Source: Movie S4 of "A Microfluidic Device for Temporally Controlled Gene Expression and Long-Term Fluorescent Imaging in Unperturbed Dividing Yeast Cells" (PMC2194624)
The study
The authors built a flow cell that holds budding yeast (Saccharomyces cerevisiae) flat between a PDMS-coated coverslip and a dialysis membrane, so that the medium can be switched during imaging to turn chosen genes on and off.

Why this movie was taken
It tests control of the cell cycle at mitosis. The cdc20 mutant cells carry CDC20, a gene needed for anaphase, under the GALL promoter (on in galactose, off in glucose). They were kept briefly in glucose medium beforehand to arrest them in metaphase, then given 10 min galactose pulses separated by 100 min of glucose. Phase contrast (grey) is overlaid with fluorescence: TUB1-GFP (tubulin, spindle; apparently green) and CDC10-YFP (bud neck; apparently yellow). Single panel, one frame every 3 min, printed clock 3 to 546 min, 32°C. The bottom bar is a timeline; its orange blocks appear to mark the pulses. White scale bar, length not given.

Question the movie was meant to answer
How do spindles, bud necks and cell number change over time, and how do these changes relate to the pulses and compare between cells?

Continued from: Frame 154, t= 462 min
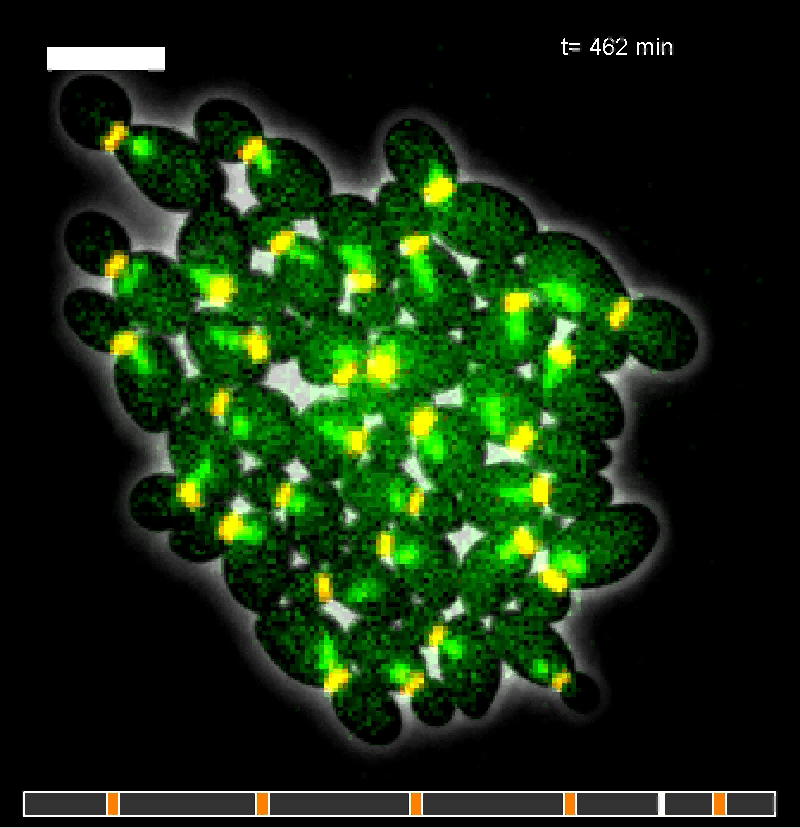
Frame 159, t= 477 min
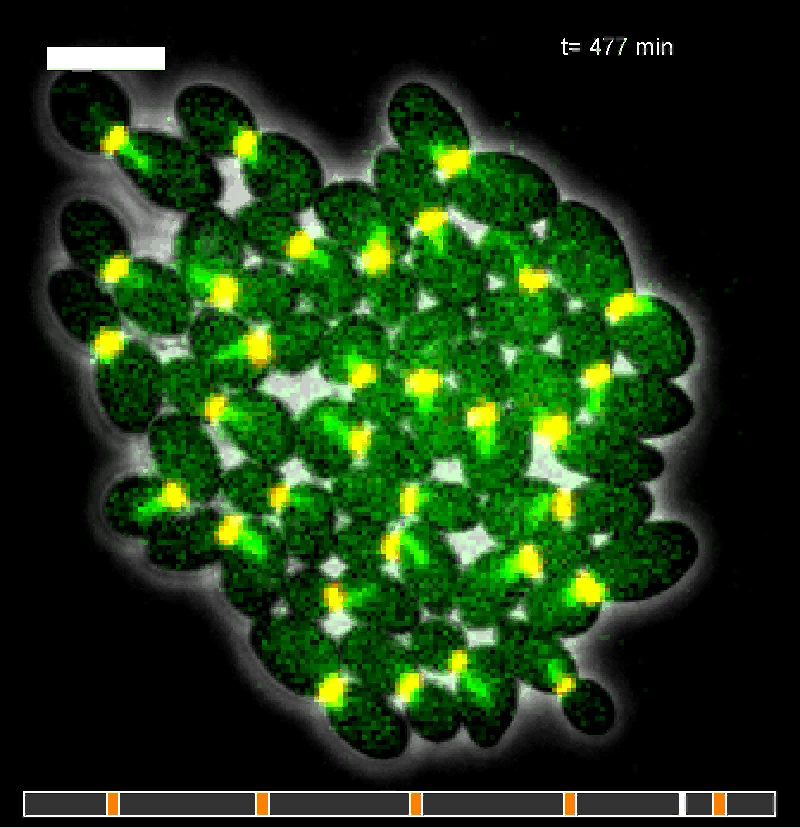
The arrested cells are still waiting for Cdc20, and their spindles are starting to move through the necks. In the right-edge cell, a Tub1-GFP bar deep in the mother swings toward the neck by 468 min, meets the collar at 471 to 474, and lies on the bud side at 477, leaving the mother without one. A lower-left cell's spindle crosses sooner, by about 471. With no pole signal left behind and the next pulse some 25 min away, this is probably dynein-type slippage rather than anaphase. The top cell's signal stays close against the bud side of its collar and by 477 lies beside the collar on both sides, so that spindle has not moved deep into the bud. Other spindles, such as the upper-left cell's, stay on the mother side.

Every traceable collar persists, and buds keep enlarging, including the late lower-right one. Crowding seems to build pressure: between 474 and 477 min the central cells abruptly shift apart, separating two adjacent collars. Probably a partly overlapping cell, blurred until then, was squeezed into the single layer under the membrane.

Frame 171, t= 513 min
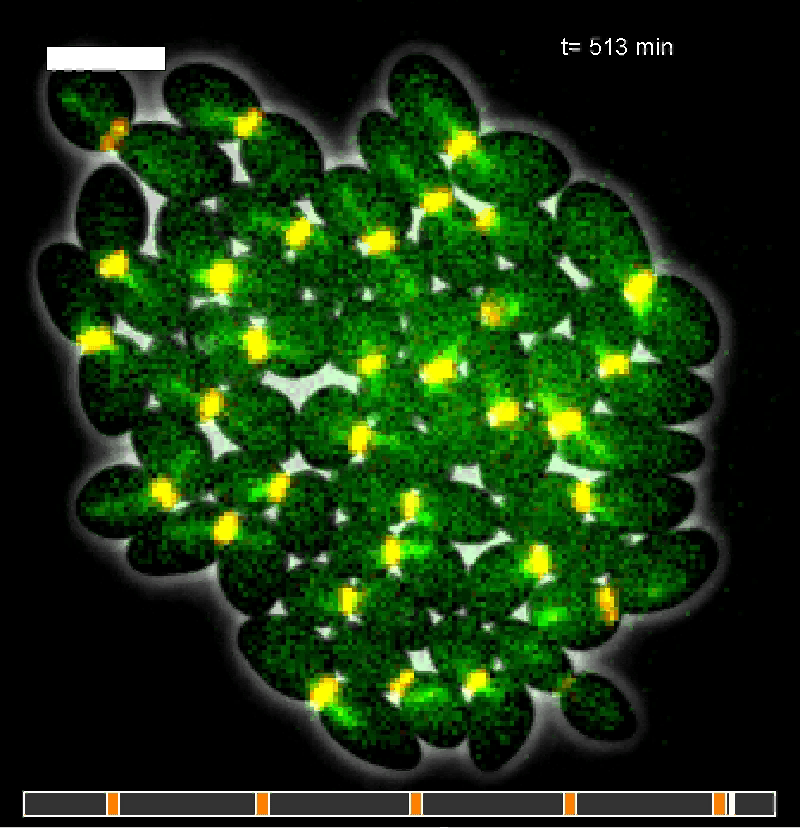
The arrest is now leaking in a few cells, while most of the colony waits for the fifth pulse (about 500 to 508 min). One upper central pair loses its Cdc10 collar between 480 and 483 min while its neighbours keep theirs. Two new patches appear nearby by about 492 to 495 and are clear by 501, probably bud sites on the separated mother and daughter. That sequence matches mitotic exit and re-entry without new galactose, perhaps on leaky or residual Cdc20. The lower-right edge cell has Tub1-GFP on both sides of its neck by 489 min and in both bodies by 495, yet keeps its collar, dimming, to 513; it probably began anaphase early but did not finish exit. The upper-left cell has signal in both bodies by 501 and a thin streak across the bud at 504, with its collar fading by 513, so it too probably started around or before the pulse. The small bottom-right cell's collar fades from 510.

Most other cells stay arrested, with strong collars. The right-edge spindle shuttles, on the bud side at 480, in the mother at 486 to 489 and again at 498 to 501, and in the bud at 504 to 507, so slippage is reversible here too. By 513 several cells, including the top pair and lower-left cells, have Tub1-GFP on both sides of the neck, consistent with early anaphase as pulse-made Cdc20 accumulates.

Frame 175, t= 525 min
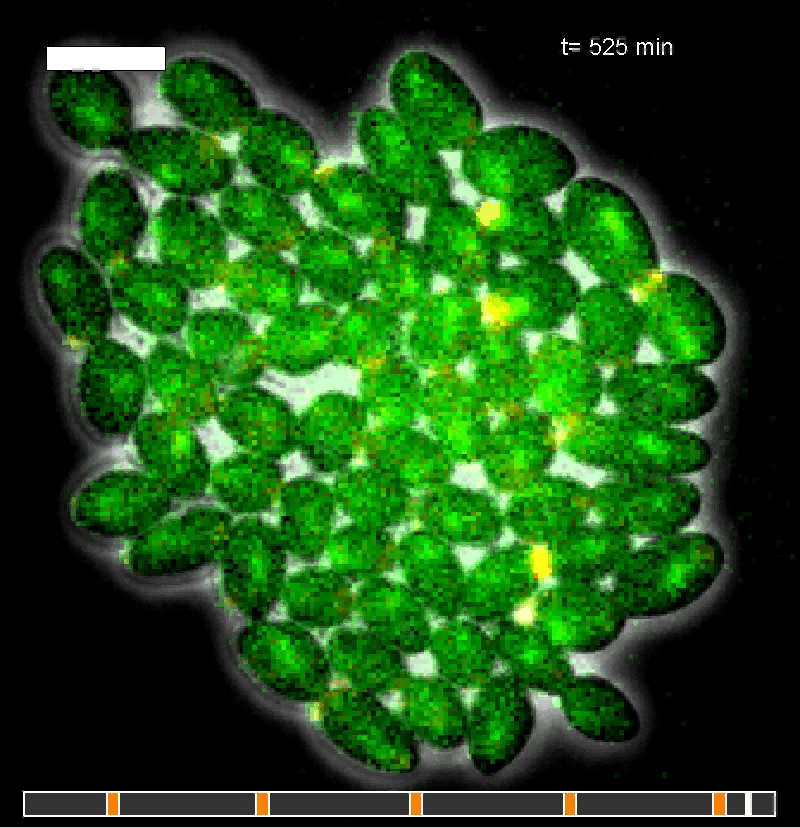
The fifth pulse has carried most of the colony through mitotic exit, turning about thirty-two budded cells into roughly sixty-four bodies. The right-edge pair shows the anaphase most clearly: at 519 min a long Tub1-GFP spindle runs from deep in one body through the Cdc10 collar into the other, where a few minutes earlier a short bar had been shuttling. By 525 it has become a streak in each body and the collar is fading, so this pair is just finishing. Elsewhere most collars are intact at 516 min, but around half are lost or fading by 519 and only a handful remain by 525. Individual collars go from strong to faint within one or two frames, so septin disassembly is switch-like in each cell and staggered by about 10 min between cells. Tub1-GFP becomes mostly diffuse as spindles break down. One lower-right collar stays strong.

The leak cells behave oppositely, which supports the earlier reading. The two new upper-central collars brighten while their neighbours' vanish, as expected if they are already in the next cycle. The early lower-right edge pair loses its old collar by about 525, and one of its bodies then has faint Cdc10 at its far end, probably a new bud site.

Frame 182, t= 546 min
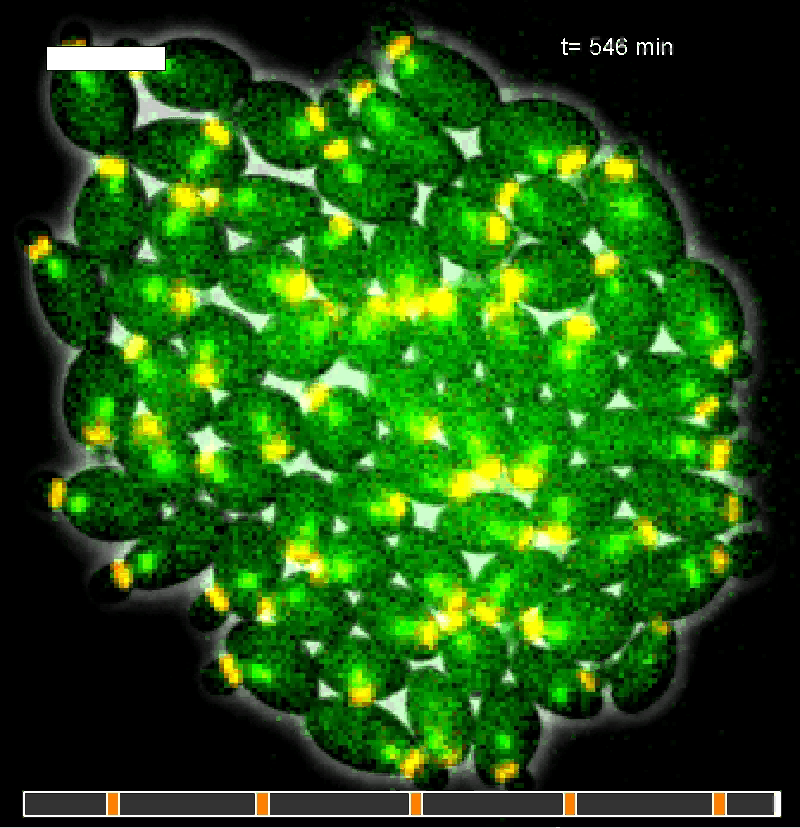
The fifth pulse has completed another round of division, and most of the roughly sixty-four bodies are re-entering the cycle in glucose. Cdc10 marks the first new sites around 528 min, spreads to many cells by 531 and to most by 537. This is about 20 min after the pulse ended, much as after the fourth. The patches sharpen into bands and small buds emerge along the colony edge by about 540 to 546 min, so septins again precede growth. Tub1-GFP gathers into foci on the mother side, probably poles beginning new spindles.

The right-edge pair was indeed just finishing: its old collar fades by 531, and by 537 both bodies have Cdc10 at their far ends, a bipolar pattern. The upper leak cell's collar instead persists and narrows, fitting its head start. A small lower-right body has only faint Cdc10 at 546, and several central cells show none.

Five pulses have thus taken two cells to about sixty-four, one division each, with the leak a minor exception.

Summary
Galactose pulses supply Cdc20, the missing trigger for anaphase, while the rest of the budding cycle runs in glucose. The two starting cells, already past mitosis, place septins at 12 and 24 min, bud by about 21 and 33 min and then stop, each with a Cdc10 collar and a Tub1-GFP spindle. Cdc20 presumably activates APC/C, which frees separase to cut cohesin and permits mitotic exit.

After each pulse (near 62, 170, 281, 392 and 500 min, about 8 min each on the timeline), spindles elongate or disperse and collars disappear, mostly 8 to 23 min after it ends. The lag fits the time needed for transcription, translation and Cdc20 build-up. New Cdc10 patches then mark bud sites, buds emerge, and spindles reassemble. Without fresh Cdc20, growth goes mainly into buds, and many spindles move through the neck, some back and forth.

The colony therefore goes from two bodies to four by 90 min, eight by 198, sixteen by 306, thirty-two by 423 and roughly sixty-four by 546. A few cells escape arrest before or around the fifth pulse.

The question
The movie answers this clearly for the colony and partly for individual cells. Body number doubles about once per pulse, with budded arrests at 279, 396 and 477 min and new cycles at 210, 423 and 546. Collars persist through glucose, vanish after pulses (sixteen at 405 min to none of the old ones by 423; most lost from 516 to 525) and reappear at new sites. Spindles stay compact during arrest and disperse after release.

Cells differ by roughly 10 min in exit and rebudding, and some daughters lag further. Anaphase is seen directly in only a few pairs, most clearly at the right edge at 519 min, because 3 min sampling, focus and crowding hide it. The final count is approximate, and without an unpulsed control the movie shows timing rather than proving cause.

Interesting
1. Spindles shuttle across the neck during arrest. The upper-left one is in the bud at 375 min, the mother from 378 to 387 and the bud again by 393; upper-right and right-edge spindles do the same. Such transits are known in Cdc20-depleted cells (PMC5365125). I am sure of the movement, less of dynein as the motor. Deleting DYN1 and labelling spindle poles and chromosomes would test this.

2. A few cells leave arrest early: an upper-central pair loses its collar by 483 min and shows new ones by 501, and a lower-right cell has split its spindle signal by 489, all before the fifth pulse could act. The second keeps its collar past 513, as if starting anaphase needs less Cdc20 than finishing exit. Leaky GALL expression, leftover Cdc20 or checkpoint adaptation could explain the escape. Confidence is moderate because cells overlap. Tagged Cdc20 and longer glucose holds would distinguish these.

3. Daughters rebud late, but not only because they are small. The third-round stragglers came from the smallest buds, yet the first upper daughter equalled its mother in size and still placed septins about 18 min later, and a large daughter lagged at 210 min. Daughter-specific factors such as Ace2 and Ash1 (PMC2756959) may add to size control. Varying pulse spacing while measuring birth size and Whi5 exit from the nucleus, with and without ACE2, would test it.

